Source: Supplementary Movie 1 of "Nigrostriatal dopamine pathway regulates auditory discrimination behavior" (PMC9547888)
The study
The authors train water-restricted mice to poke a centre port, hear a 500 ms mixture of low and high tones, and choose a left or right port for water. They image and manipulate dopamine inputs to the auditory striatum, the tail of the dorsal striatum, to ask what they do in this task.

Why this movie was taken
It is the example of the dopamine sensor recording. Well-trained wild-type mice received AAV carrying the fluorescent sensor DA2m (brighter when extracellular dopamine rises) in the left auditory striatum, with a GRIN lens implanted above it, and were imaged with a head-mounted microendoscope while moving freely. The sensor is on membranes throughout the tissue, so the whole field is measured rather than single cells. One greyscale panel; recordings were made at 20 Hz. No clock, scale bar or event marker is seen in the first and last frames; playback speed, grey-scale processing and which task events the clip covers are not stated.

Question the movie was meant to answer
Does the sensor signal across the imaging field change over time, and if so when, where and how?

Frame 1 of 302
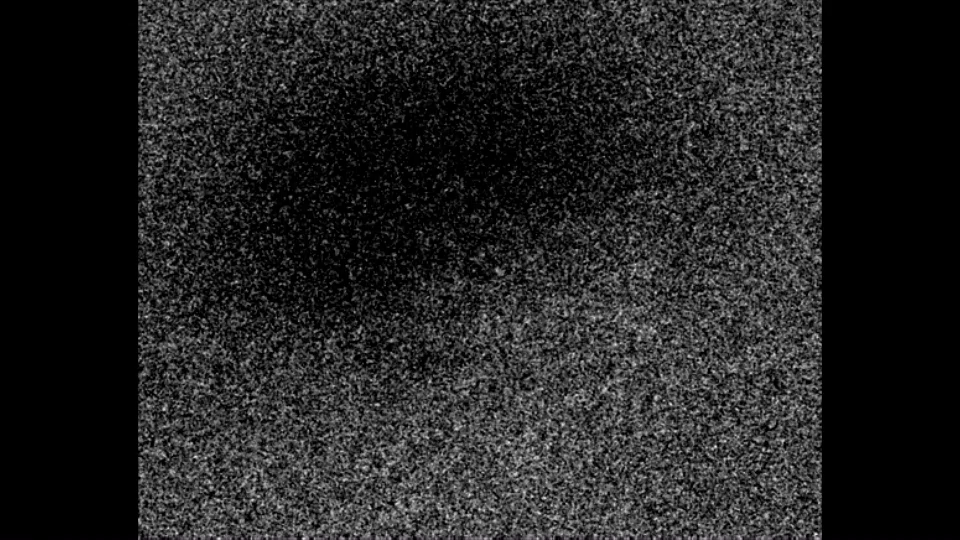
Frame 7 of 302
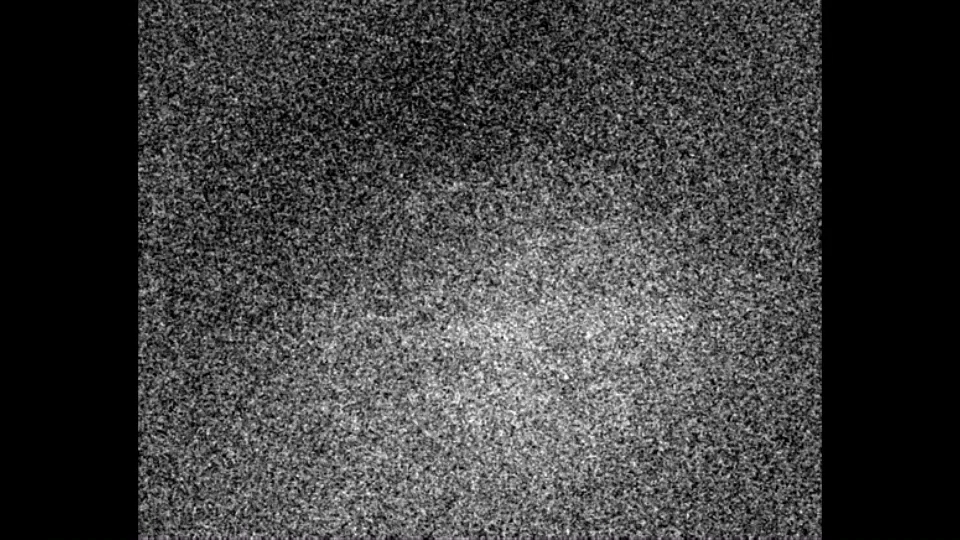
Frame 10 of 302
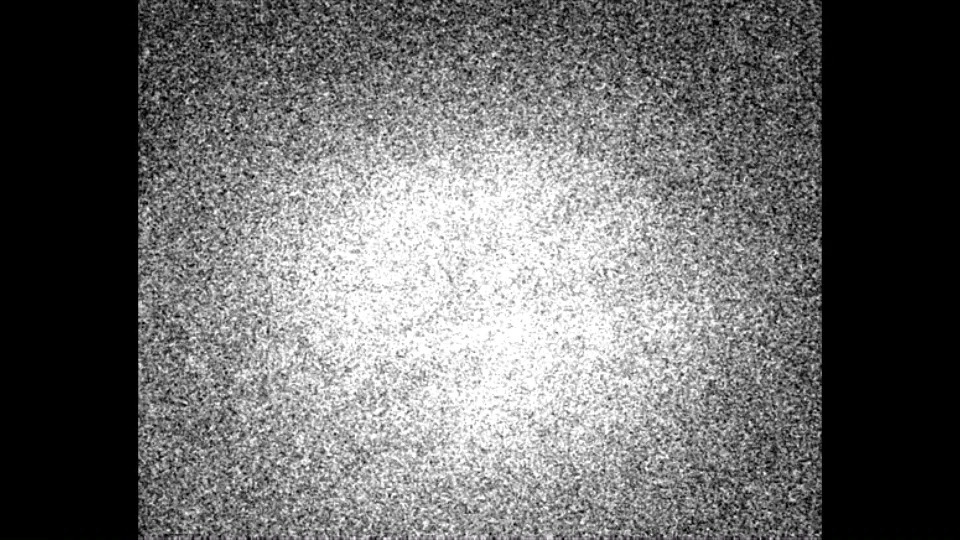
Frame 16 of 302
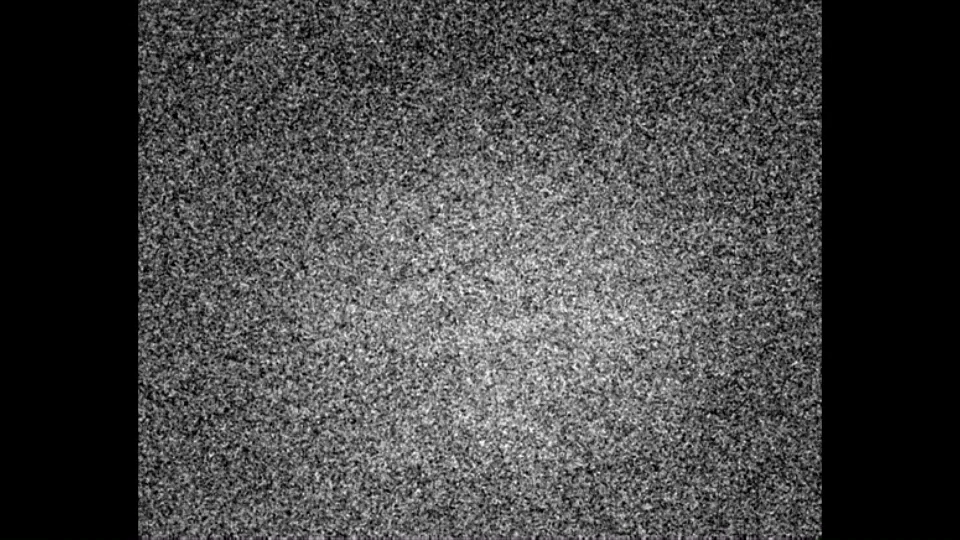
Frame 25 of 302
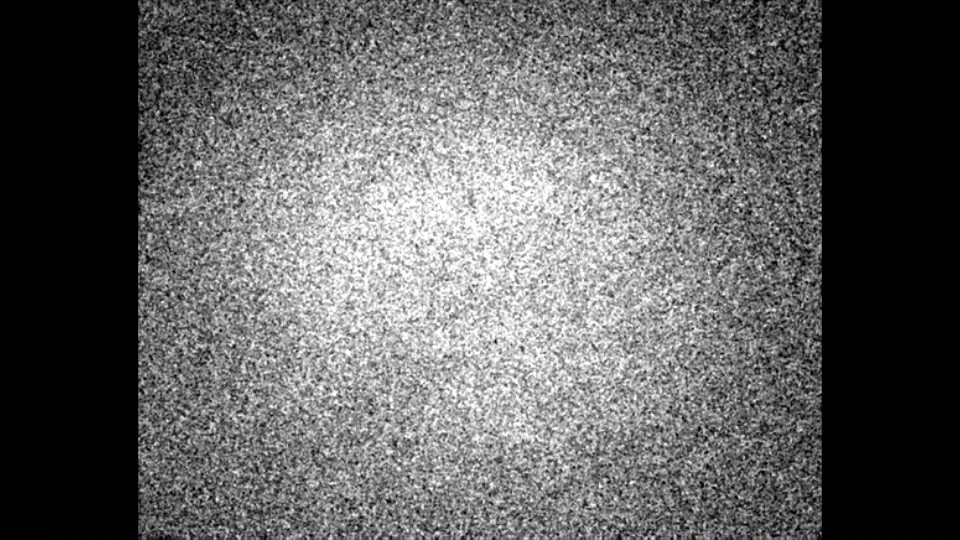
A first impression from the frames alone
A recurring oblique border divides the imaged striatal tail into two domains with different sensor histories. Seen: in low or intermediate states that occur many surges apart (1, 7, 121-124, 298-301), the same side is dark and the other lighter, and the transition follows nearly the same oblique line. In 124 it is rather abrupt for out-of-focus one-photon fluorescence, with lower-right tissue above the margins while upper-left tissue is far below them. The notes treat this as one side swinging more, but a fixed border suggests two compartments. Established: the caudal striatum contains zones with unequal D1/D2 cell composition, and dopamine input is not uniform. Inference: the lens may straddle two dopamine territories. An expression edge, a vessel or fibre bundle, or a tilted focal plane could also make such a border.

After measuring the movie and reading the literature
Dopamine sensor glow tilts smoothly, without sharp border
In one movie the dopamine-sensor glow was clearly lopsided along an oblique axis during the rise of only 2 of 10 surges, and the change across the field is a broad ramp rather than a sharp edge, so it does not show two tissue compartments and could come from a slight shift or tilt of the optics.

The first reader saw an oblique line repeatedly dividing a dark upper-left from a lighter lower-right field and proposed two dopamine territories.

The tests that would settle the cause (raw fluorescence, registration shifts, task times, a GFP movie, a second animal) cannot be run here. What can be counted speaks against the stronger reading: of 10 surges, only 2 show a large upper-left deficit while rising, one more shows a weak one, and 7 show little or none. In frames 181-301 the mode falls to 0.9% of variance and changes shape.

The asymmetry itself is real in the pixels. The file has 202 distinct images. Field-wide brightening carries 91% of the variance; the second mode, 2.3%, is an oblique dipole, reproducible between odd and even images (r 0.97) and between the first and middle parts of the movie, with nearly the same tilt and position. It is not a clipping effect.

It is not a sharp border. The raw transition spans 122-185 px. Divided by the field's bell-shaped brightness, the pattern is fitted almost as well by a ramp (94.7%) as by a step-like curve (96.2%). The slight advantage of the curve is real: a pure ramp gives none. It matches a step blurred by about 120-130 px, whereas less blurred artificial steps are easily recognised. Two territories seen through heavy scatter therefore remain possible, at about 13%, though spots of 10-20 px are resolved in the same field.

Nor is a time lead shown. The lower right reaches half-rise first in 6 of 10 surges and second in 4, always within one image.

Sideways slip of tissue is unlikely: texture stays in place and the implied slip is under 0.1 px, although the correlation with the mode (0.21) just exceeds its null limit (0.20). A displaced vignette, tilt or focus change would give much the same map; the authors' rigid registration does not rule it out, and the GFP control is described only as a tone-aligned average. Graded dopamine is about as plausible. Directional neuromodulator spread in dorsal striatum is known (PMC10611775), as are anatomical divisions of the caudal striatum (PMC6778543; the paper's Fig. 4b), but nothing ties this lens to them. The fall is also faster than DA2m's published off time if playback is real time.

The paper averages the whole field, and the passages and figures read report no spatial structure. This merits a look at raw data, not a claim about compartments.

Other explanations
1. Two dopamine compartments. Sharp boundary: about 2%, rejected by width. Blurred by sigma about 120 px through scatter: about 13%. For: fits the ramp's slight bend; caudal striatum has TH-poor and D1/D2-uneven divisions (PMC6778543) and the paper's Fig. 4b traces a D1R-rich zone. Against: dark spots and stripes of about 10-20 px are resolved; strong in 2 of 10 surges only; lens not mapped to any division.
2. Moving vignette, z-focus or tilt: about 40%, not excluded. The GFP control is described as a tone-aligned average, which does not test spatial tilt.
3. Residual in-plane tissue slip: about 2%. Injected 0.5 px slips locked to PC2 gave r 0.78-0.98. Real r is 0.21 in y, marginally above the circular-shift 95% null of 0.20, with implied slip under 0.1 px; x 0.08. Depends on the assumed dF/F.
4. Haemodynamic absorption: about 8% (inference). One wavelength; 50 ms jumps argue against it as sole cause.
5. Fibre bundle or expression edge: static, so cannot alone change UL/LR with time; may explain stripes near y = 320 px in the LR lobe.
6. Display clipping: negligible; map survives.

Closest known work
Nearest: PMC10611775 (opened by passages): acetylcholine waves in dorsal striatum via window or 1 mm GRIN lens; cites earlier dopamine waves along the mediolateral axis. Same: directional, graded sensor signal in a striatal field. Differs: dorsal striatum, acetylcholine in vivo, axis known, many waves and mice; here tail, axis unknown, 2 of 10 surges, one mouse, no resolvable velocity. Left as new: only a possible graded sensor asymmetry inside the auditory tail.
PMC6778543 (opened by passages): D1R fraction 88.6/14.7/49.3% in three divisions, intermediate one TH-poor; anatomy only. PMC9541146 (opened by passages): rat tail vs dorsolateral release kinetics; not within the tail. PMC7672611 (opened by passages): DA2m half-times 40 ms on, 1300 ms off in cells. The movie falls faster (UL 197 to 58 in 0.25 s if 20 Hz): counts against a pure sensor reading or real-time playback. PMC12871720 (listing only): striatum-wide micro-fibre arrays.

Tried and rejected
Consistent LR lead or travelling wave: mean lag about 24 ms, but sign 6 of 10 vs 4 of 10 and below one image; dropped. Pure linear ramp: real erf gain 0.015 vs 0.000 for a ramp, so softened to broad ramp. Sharp step: rejected. Tissue slip: rejected as main cause. Band-pass PCA: no clear shift mode tied to PC2 (component 4 correlates -0.48 with PC2, without a clear moving pattern). Bright spot beside a dark spot looked like a motion dipole; both keep about fixed places at high and low PC2. Frame-edge brightness: differences of 0.3 to 2.6 grey levels at three edges and 4.6 (about 1 sd) at the right edge, inconclusive. Camera-fixed pattern: inconclusive. Clipping: rejected.

